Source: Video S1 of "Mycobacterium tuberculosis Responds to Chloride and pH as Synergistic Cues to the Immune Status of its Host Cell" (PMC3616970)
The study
The authors study the chemical environment inside phagosomes, the compartments in which macrophages enclose what they engulf and in which Mycobacterium tuberculosis lives. They use sensor beads and reporter bacteria to ask about chloride and pH there.

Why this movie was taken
It follows individual chloride sensor beads, with no bacteria, added to living mouse bone marrow-derived macrophages (from wild-type C57BL/6J mice). The IgG beads carry two dyes: BAC (green), which is quenched, so dimmer, when chloride is higher and does not respond to pH; and Alexa Fluor 594 (red), a calibration dye. Where both are bright the overlay looks yellow. The grey background is probably transmitted light; the paper does not say. Single panel, confocal, 10 z-sections over 12 µm merged at each time point, one frame every 2 min for 60 min, at about 2–5 beads per macrophage. Imaging began within 2–3 min of adding the beads. No clock or scale bar is visible in the first and last frames.

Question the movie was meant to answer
Does the chloride level around individual beads change over the hour after they are added to macrophages, and do all beads behave alike?

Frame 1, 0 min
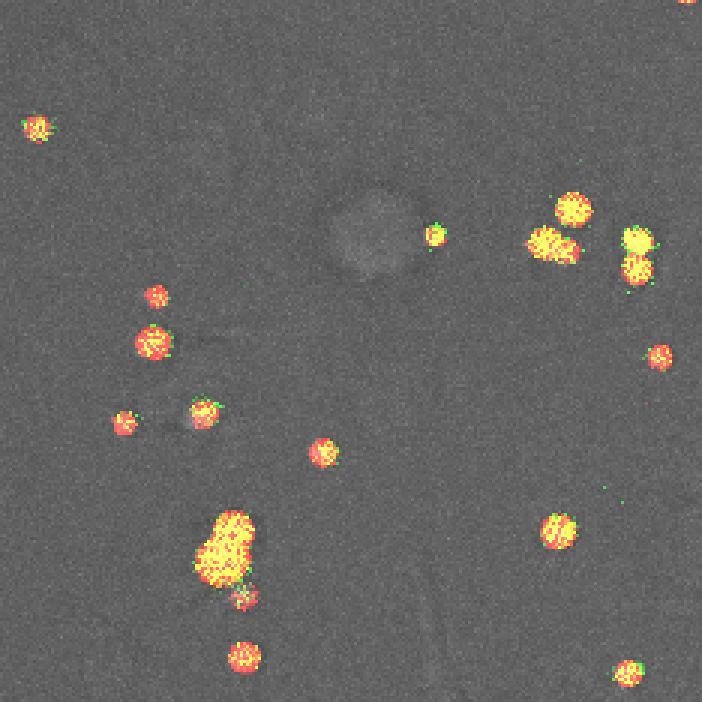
Bone marrow-derived macrophages have just met beads coated with IgG, which their Fcγ receptors recognise. In macrophages generally, this binding drives actin to wrap membrane around the particle and seal it into a phagosome. The phagosome then fuses with endosomes and lysosomes, and its V-ATPase pumps in protons. Chloride entering through channels or proton-coupled exchangers can balance that positive charge, and luminal chloride is known to climb along this pathway, to above 100 mM in lysosomes (PMC7940362), so it is expected to rise as the compartment acidifies.

Each bead reports on its immediate surroundings: chloride quenches BAC, while Alexa Fluor 594 gives a reference on the same bead. Loss of BAC relative to Alexa would therefore indicate rising chloride, and BAC's insensitivity to pH separates this from acidification itself.

At this first time point, most beads carry substantial BAC along with Alexa, much as beads do in buffer without cells; this is the starting level, not proof of low chloride. They already differ, though: the paired and clustered beads are mostly BAC-rich, while several single beads show relatively more Alexa. In the companion movie of beads in buffer alone every bead starts BAC-rich, small ones included, so if the two are displayed alike, uneven dye loading probably explains only part of this spread, and different moments of contact or uptake, or different depths, may explain the rest. Each bead is still best compared with itself. The macrophages are barely outlined, with only a faint rounded body beside one bead, so the frame cannot show which beads are bound and which are already enclosed.

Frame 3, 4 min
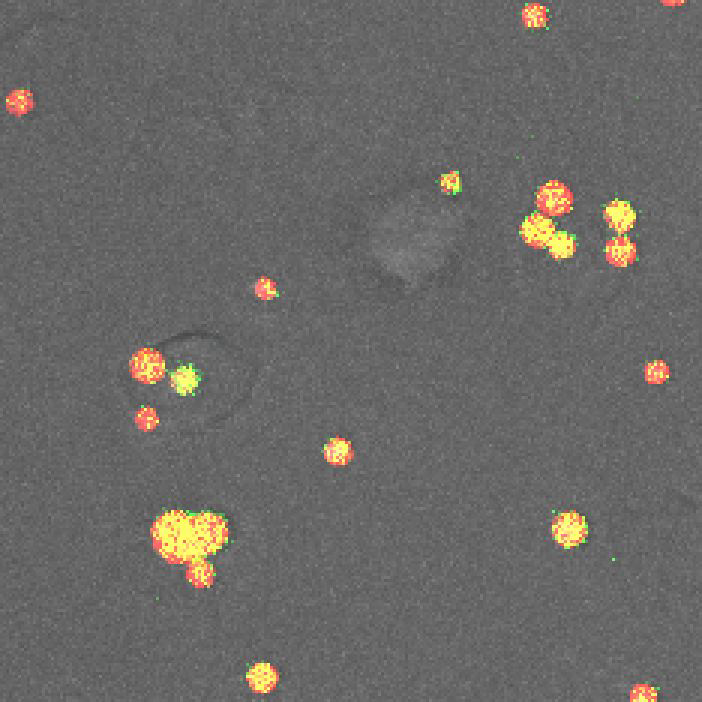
The macrophages are actively moving and gathering beads, but the beads do not yet share a chloride rise. One macrophage's rounded outline has become visible around three beads: two lie at its margin while the third moves from lower in the cell toward the larger one. Cytoskeletal traction on bound or newly enclosed cargo would explain this, though the merged z-sections cannot show whether a bead is sealed in. Elsewhere, the large cluster rearranges, and one small bead travels well away from its neighbours, either carried by an unseen cell or still loose.

BAC relative to Alexa changes in opposite directions. The bead moving within the outlined macrophage gains BAC over both steps, and so do the small bead attached to the large cluster and the single bead below it, each roughly doubling its BAC by 4 min. That is opposite to a chloride rise, and since it occurs in three separate places it is not one cell's peculiarity. These beads may have entered new compartments holding less chloride than the medium, but settling fully into the imaged depth, or movement between channel scans, could also raise the signal. The top bead of the trio and the far single bead look more Alexa-dominated only at 4 min, too briefly to call quenching.

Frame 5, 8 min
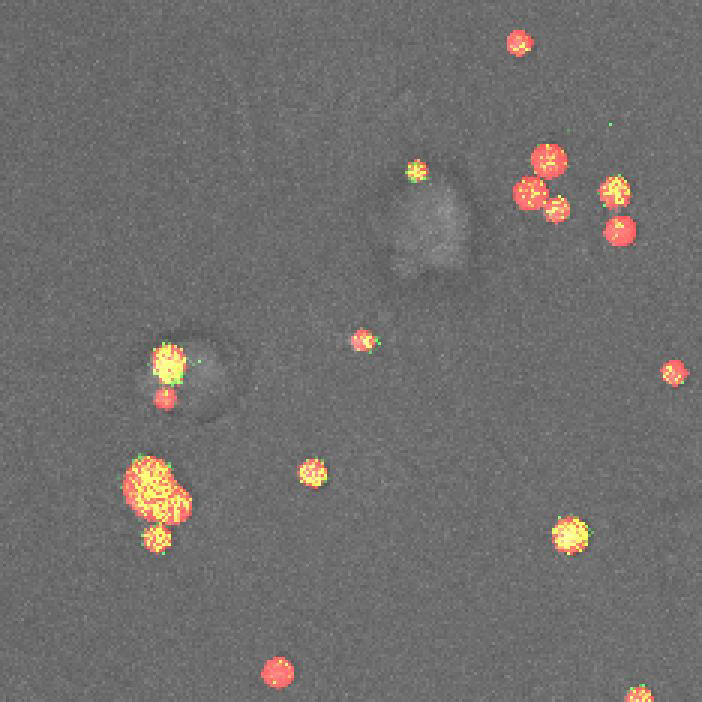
Chloride now appears to be rising around a subset of beads, and they are not in step. In the trio away from the outlined macrophages, the top bead continues the loss of BAC relative to Alexa that looked too brief to call at 4 min. The left bead follows by 6 min, while the lower one stays BAC-rich until 8 min. The lower bead of the neighbouring pair and the lowest single bead also dim over successive steps. Early endosome fusion bringing in chloride, or chloride entry alongside proton pumping, would fit, with staggered starts probably reflecting different uptake or fusion times.

The BAC-rich single bead at the lower right barely changes, which argues against uniform photobleaching; it may still be outside a cell or in an immature phagosome. The outlined macrophage draws its three beads together, leaving the formerly moving bead overlapping the larger one, so their combined BAC cannot be assigned to either. Its small neighbour is now strongly Alexa-dominated, so even beads beside one another differ.

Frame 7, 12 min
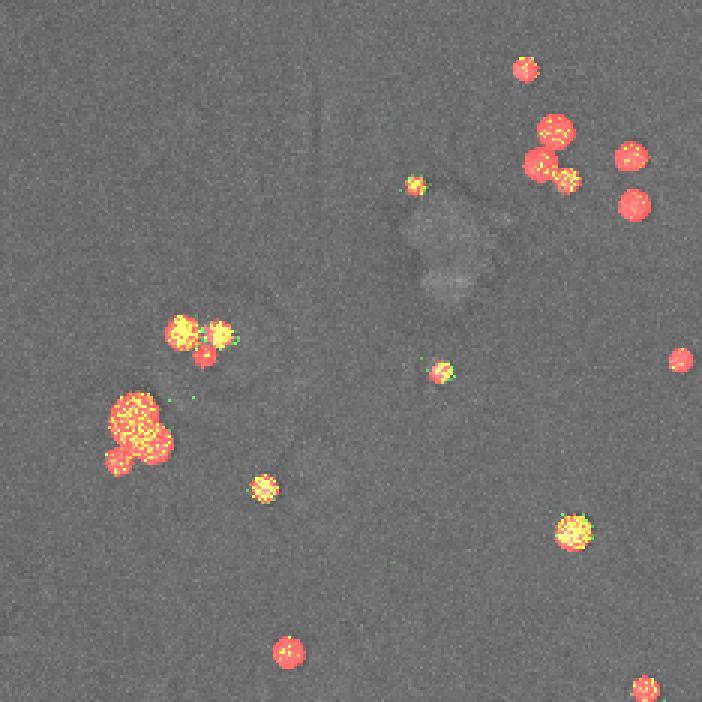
The chloride rise is spreading to more beads, each still on its own schedule. The upper bead of the pair, BAC-rich at 8 min, loses much of its BAC by 10 min and nearly matches its already quenched partner at 12 min. The large cluster and its small attached bead also lose BAC over both steps, the small bead more completely. Such drops within minutes probably reflect phagosomes beginning to mature, as fusion or chloride transport alters their contents, though neither process is visible here.

The outlined macrophage's two overlapping beads separate, and both prove BAC-rich while their small neighbour stays Alexa-dominated. If all three are inside, this one cell holds compartments at different stages; unequal dye loading or an unsealed bead could also explain it. Two isolated beads also keep their BAC, one of them while travelling, so movement alone does not mark a chloride rise. Their persistence again argues against general bleaching.

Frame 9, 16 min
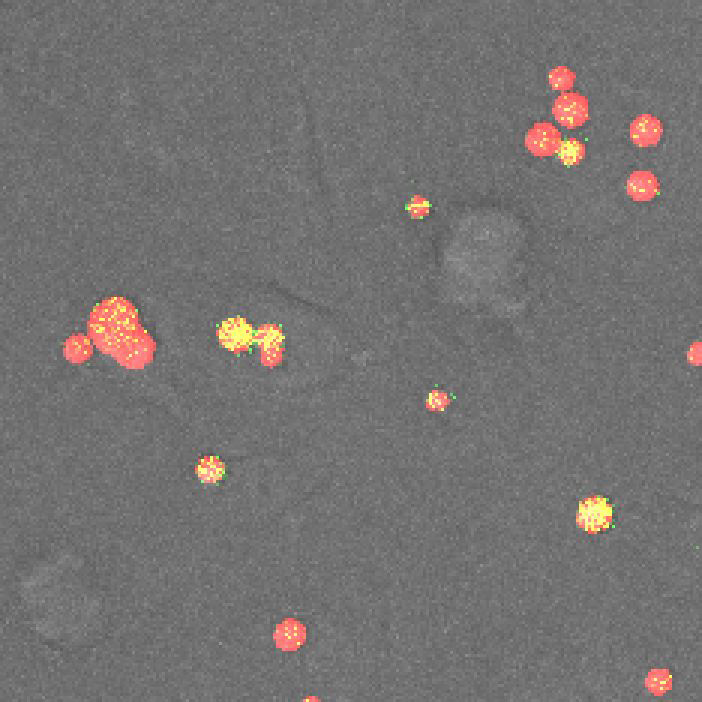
The chloride rise now advances unevenly even among touching beads. Within the large cluster, the lower bead loses nearly all its BAC by 16 min while the upper one fades more slowly, as expected if their phagosomes are separate or fuse with endosomes at different rates. The cluster also turns and shifts past the neighbouring trio, so the macrophage is probably transporting this cargo as it matures. In that trio, the largest bead stays BAC-rich; its right neighbour appears dimmer at 16 min, but overlap with the quenched bead makes that uncertain.

The small bead midway between the groups dims by 14 min and only partly recovers. The travelling isolated bead and the one beside the rounded cell dim only at 16 min, too recently to call. Against the trend, the small bead in the upper group regains BAC over both steps beside stably quenched neighbours. Its compartment may have lost chloride, though changing focus or position could contribute. The lower-right bead remains bright, still arguing against general bleaching.

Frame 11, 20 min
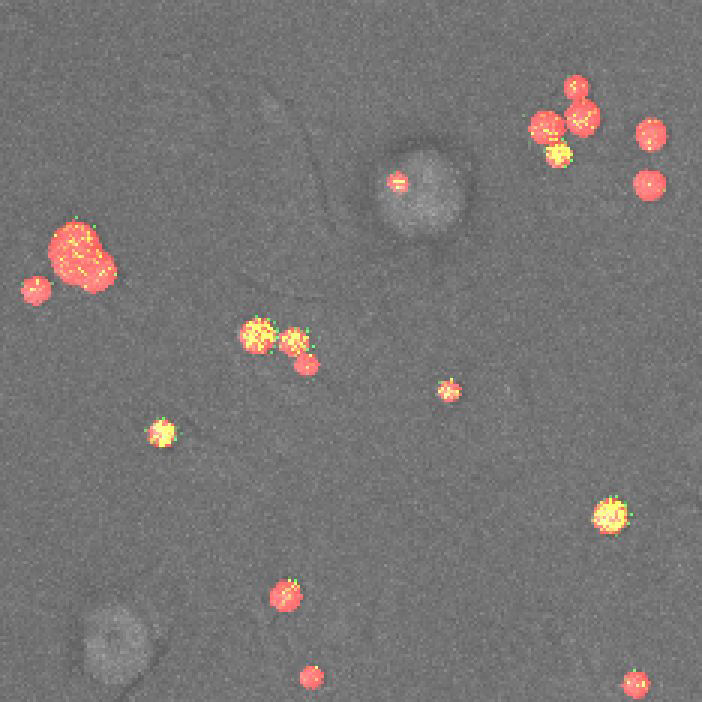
The macrophages keep some beads in a high-chloride environment while others remain little quenched, so the rise is still not shared. The most striking change is where the rounded cell body shifts and overlaps the small bead beside it. That bead still carries BAC when separate at 18 min, then loses most of it by 20 min. Uptake, or arrival in a chloride-rich compartment, could explain this, but the merged z-sections cannot show whether it lies inside, and one step is too brief to call sustained quenching.

The large cluster moves on together, its upper bead losing a little more BAC and approaching its quenched partner, which fits slower maturation. In the neighbouring trio, the right bead pulls clear and proves still BAC-rich, so its dimming at 16 min was probably overlap. The travelling bead regains BAC over both steps, so its 16 min dip was not lasting quenching either. The small BAC-rich bead in the upper group holds its gain, making a momentary focus change less likely.

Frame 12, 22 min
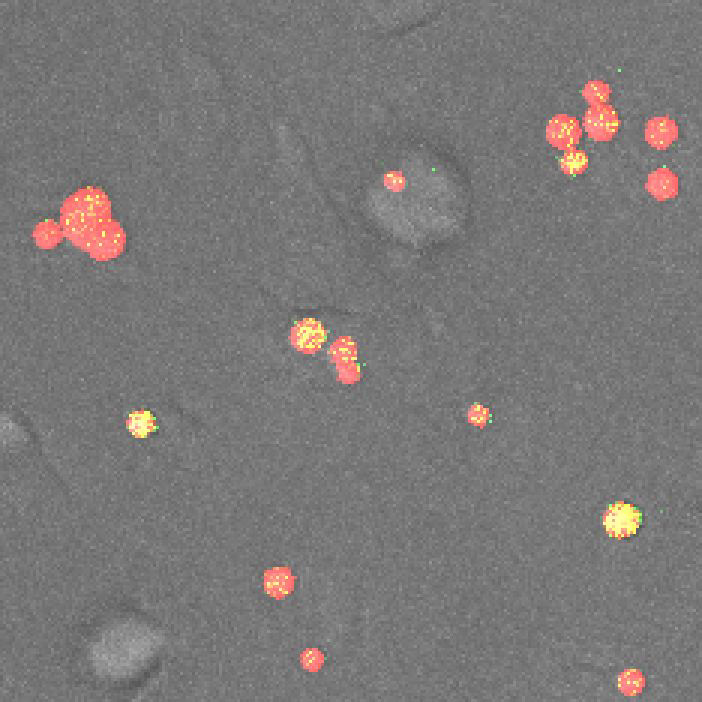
The macrophages move their cargo in different directions without bringing it to a common chloride level. The large cluster and its small companion advance together while the neighbouring trio shifts away to the side. This is not stage drift, so probably separate cells, or separate parts of one spreading cell, are pulling on each group.

Within the trio, the right bead loses much of its BAC in this single step. It again partly overlaps its quenched neighbour, but its exposed upper side looks dimmer too, so chloride may be starting to rise around it; a later frame must show whether this lasts. The largest bead dims only slightly.

The bead at the edge of the rounded cell stays strongly quenched, making its drop at 20 min more likely a real move into a chloride-rich compartment. The small BAC-rich bead in the upper group gives up part of its earlier gain, while the isolated travelling bead and the lower-right bead remain bright.

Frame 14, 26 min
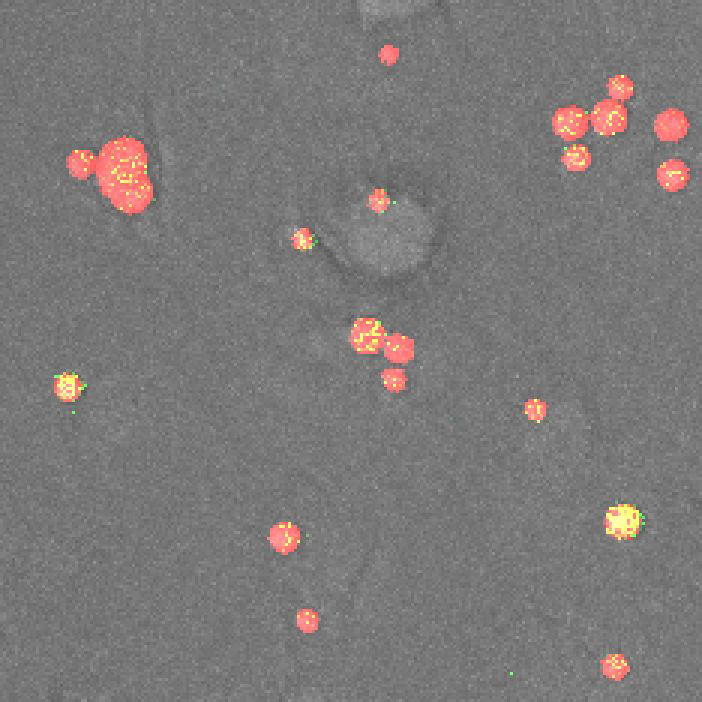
The macrophages now bring the trio's last two BAC-rich beads into the chloride rise. The right bead, exposed as it separates from its quenched neighbour, stays low in BAC at 24 min and dims further by 26 min, so its drop at 22 min was not just overlap. The largest bead loses about half its BAC by 24 min but shows no further loss at 26 min, as expected if its phagosome is maturing later or more slowly. All three end up shifted the same way, so one macrophage probably carries them.

The small bead in the upper group continues losing the BAC it had regained. Its earlier gain was therefore temporary, for reasons the movie cannot resolve. Three quenched beads in the lower part of the field, well apart from one another, also brighten slightly together at 24 min and are dim again at 26 min; so shared a blip is more likely a passing focus change than chloride leaving several compartments at once.

The rounded cell moves with its quenched bead still at its edge, favouring attachment or enclosure. Another bead, with moderate BAC, appears beside this cell at 26 min, perhaps entering the imaged depth; its uptake was not seen. The travelling bead dims somewhat but, like the lower-right bead, remains comparatively BAC-rich.

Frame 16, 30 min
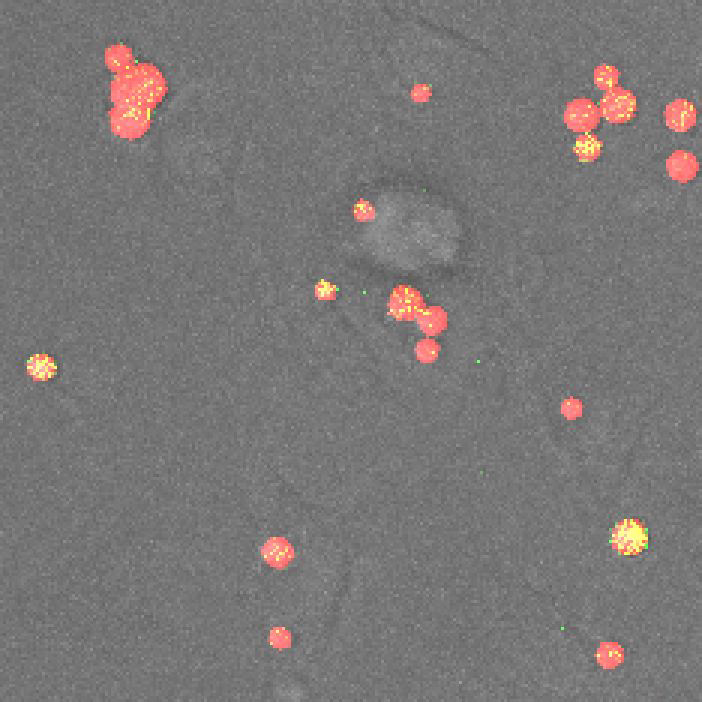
The macrophages keep transporting and rearranging their cargo while most beads simply hold the high chloride already reached. The large cluster advances at both steps, then turns between 28 and 30 min so that its small companion swings round to the leading end. Both stay strongly quenched, so this traction no longer accompanies any chloride change. The trio travels together toward the rounded cell; its right bead remains quenched while its largest bead resumes its decline, losing about half of what BAC it had at 26 min but still keeping some.

The small bead to the right of the trio drops to almost pure Alexa by 28 min and stays there, probably completing its rise. The newcomer near the rounded cell instead becomes more BAC-rich as it moves along the cell's side, so it may be unenclosed or in a very young compartment. In the upper group, the fluctuating small bead brightens again while its touching neighbours stay quenched, so its chloride has probably not settled, although a change in its own depth could contribute. The lower-right bead remains bright.

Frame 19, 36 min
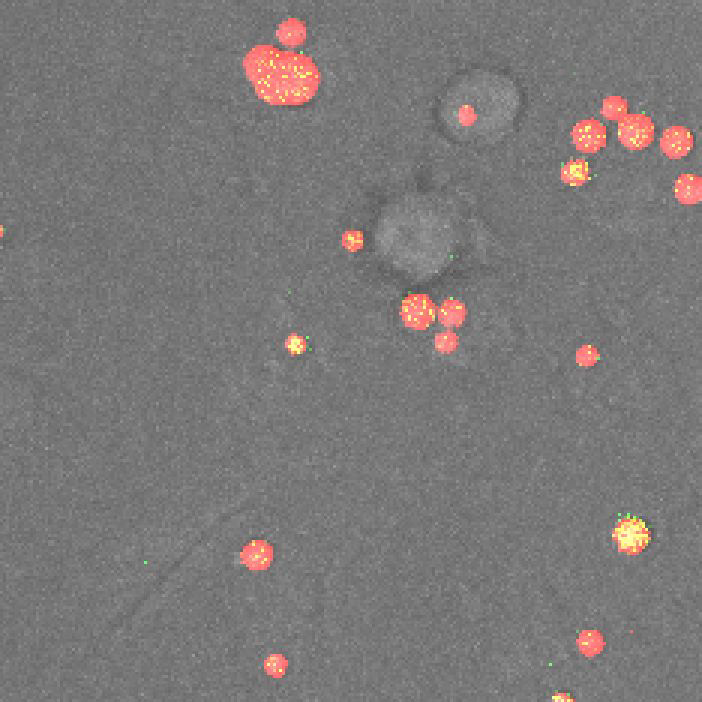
The macrophages continue to move cargo whose chloride is mostly settled: beads quenched earlier stay quenched, and no new bead clearly joins them. The large cluster travels fast at every step, its small companion in tow, without regaining BAC, so its high-chloride state survives vigorous transport. The upper group and the neighbouring pair, until now separate, draw together into an arc by 36 min, so one macrophage may be gathering both sets of cargo, or two cells have met.

A second macrophage rounds up around a small, strongly quenched single bead. Its faint body is visible by 32 min and sharply outlined by 36 min, with the bead inside the outline. This is the best match so far between low BAC and probable enclosure, although the merged z-sections cannot exclude a bead above or below the cell.

Beside the first rounded cell, the quenched bead separates from the visible body yet stays low in BAC. This weakens my earlier suggestion that this cell holds it, unless thin, unseen cytoplasm does. The nearby newcomer moves away still BAC-rich. The lower-right bead and the fluctuating upper-group bead also remain BAC-rich, while the left-hand traveller leaves view unquenched.

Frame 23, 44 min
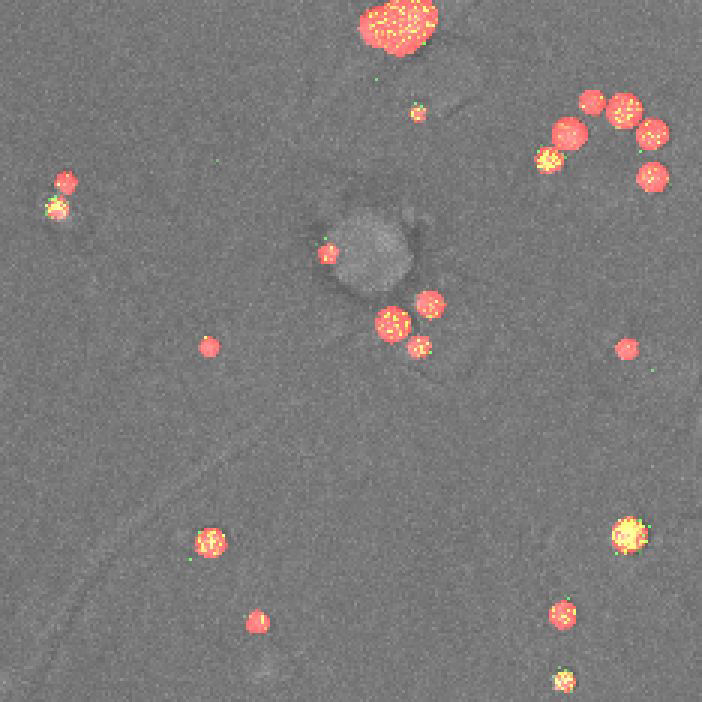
The macrophages bring one late bead into the chloride rise. The BAC-rich newcomer near the first rounded cell loses most of its BAC between 36 and 38 min and stays low through 44 min as it moves away. So abrupt and lasting a drop suggests sudden chloride entry, probably through fusion of its phagosome with a chloride-rich compartment, and shows that its earlier brightness was not fixed by dye loading.

The lower-left bead does the opposite, gaining BAC by 40 min and holding the gain through 44 min, so quenching can partly reverse; chloride loss or a shift in focus could explain this. A macrophage's long, thin process is now visible near it, reaching diagonally toward the middle of the field.

At 42 min a separate rounded outline appears beside the trio, pressed against the first rounded cell, so the trio probably has its own carrier. The first rounded cell's quenched bead, which had stood clear at 38 min, is again at its edge from 40 min. The second macrophage's rounded outline fades, probably as it flattens, and its bead lies outside the visible body by 40 min, making the enclosure I inferred less certain. That bead stays quenched until 42 min; its apparent BAC gain at 44 min is too recent to call. Two touching beads at the left travel together despite unequal BAC, while the lower-right bead remains bright.

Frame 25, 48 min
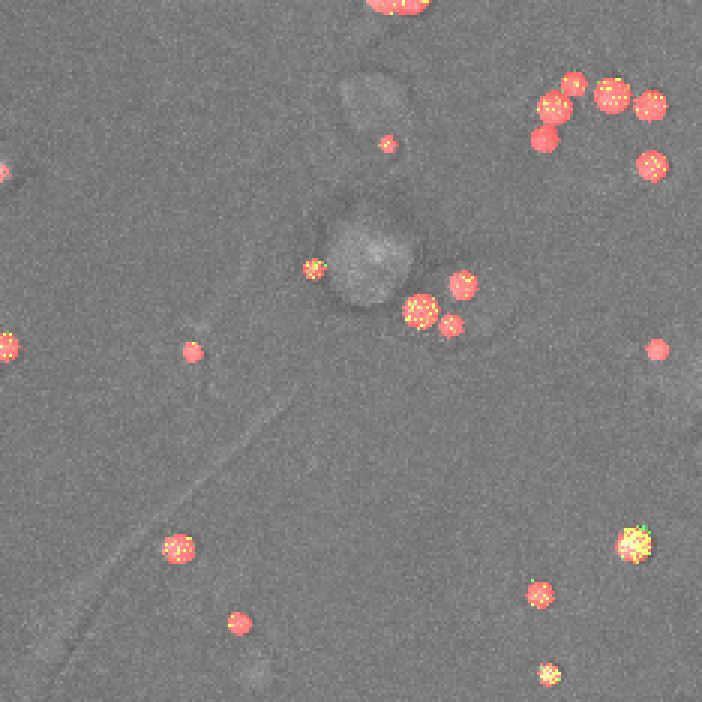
The macrophages bring the upper group's last BAC-rich bead into the chloride rise. This small bead, which has fluctuated throughout, loses most of its BAC by 46 min and nearly all by 48 min, while its neighbours stay quenched. The drop is deeper than its temporary decline near 26 min, so its phagosome has probably now fused or begun importing chloride in earnest, though later frames must show whether this lasts.

The second macrophage rounds up again at 46 min with its bead inside the outline, then pulls away so that the bead lies just outside the visible body. The bead is low in BAC at both times, so its apparent gain at 44 min was transient, and whether it is enclosed remains open. The BAC-rich member of the left-hand pair also dims by 46 min as the pair turns and moves toward the edge of view, too briefly followed to call sustained.

The lower-right bead stays bright, so the chloride rise is still not universal.

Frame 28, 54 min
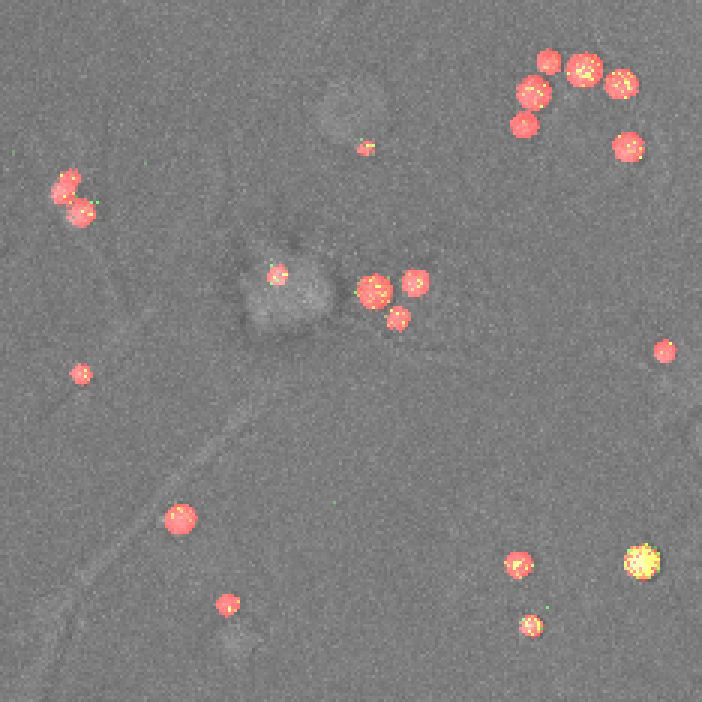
The macrophages mostly maintain the high chloride already reached while they keep moving cargo. The upper group drifts together with every bead low in BAC, so its last bead's late drop has lasted 6 min and looks like a real, delayed chloride rise.

A macrophage body is again faintly visible beside the trio at 52 min, as it was at 42 min, with the beads at its margin. This supports a carrier separate from the first rounded cell, and the largest bead still keeps some BAC. The first rounded cell shifts and becomes irregular, its body sliding over the bead at its edge at 52–54 min. That bead has been mostly quenched since 20 min; the slight BAC gain it showed at 48 min is gone by 50 min, so it was a brief flicker. Since the bead was quenched well before this overlap, overlap alone cannot mark uptake.

At the left, two beads move back into view, and a third joins them by 54 min, all low in BAC. The lower-right bead stays bright: probably never internalised, or in a compartment that has not gained chloride.

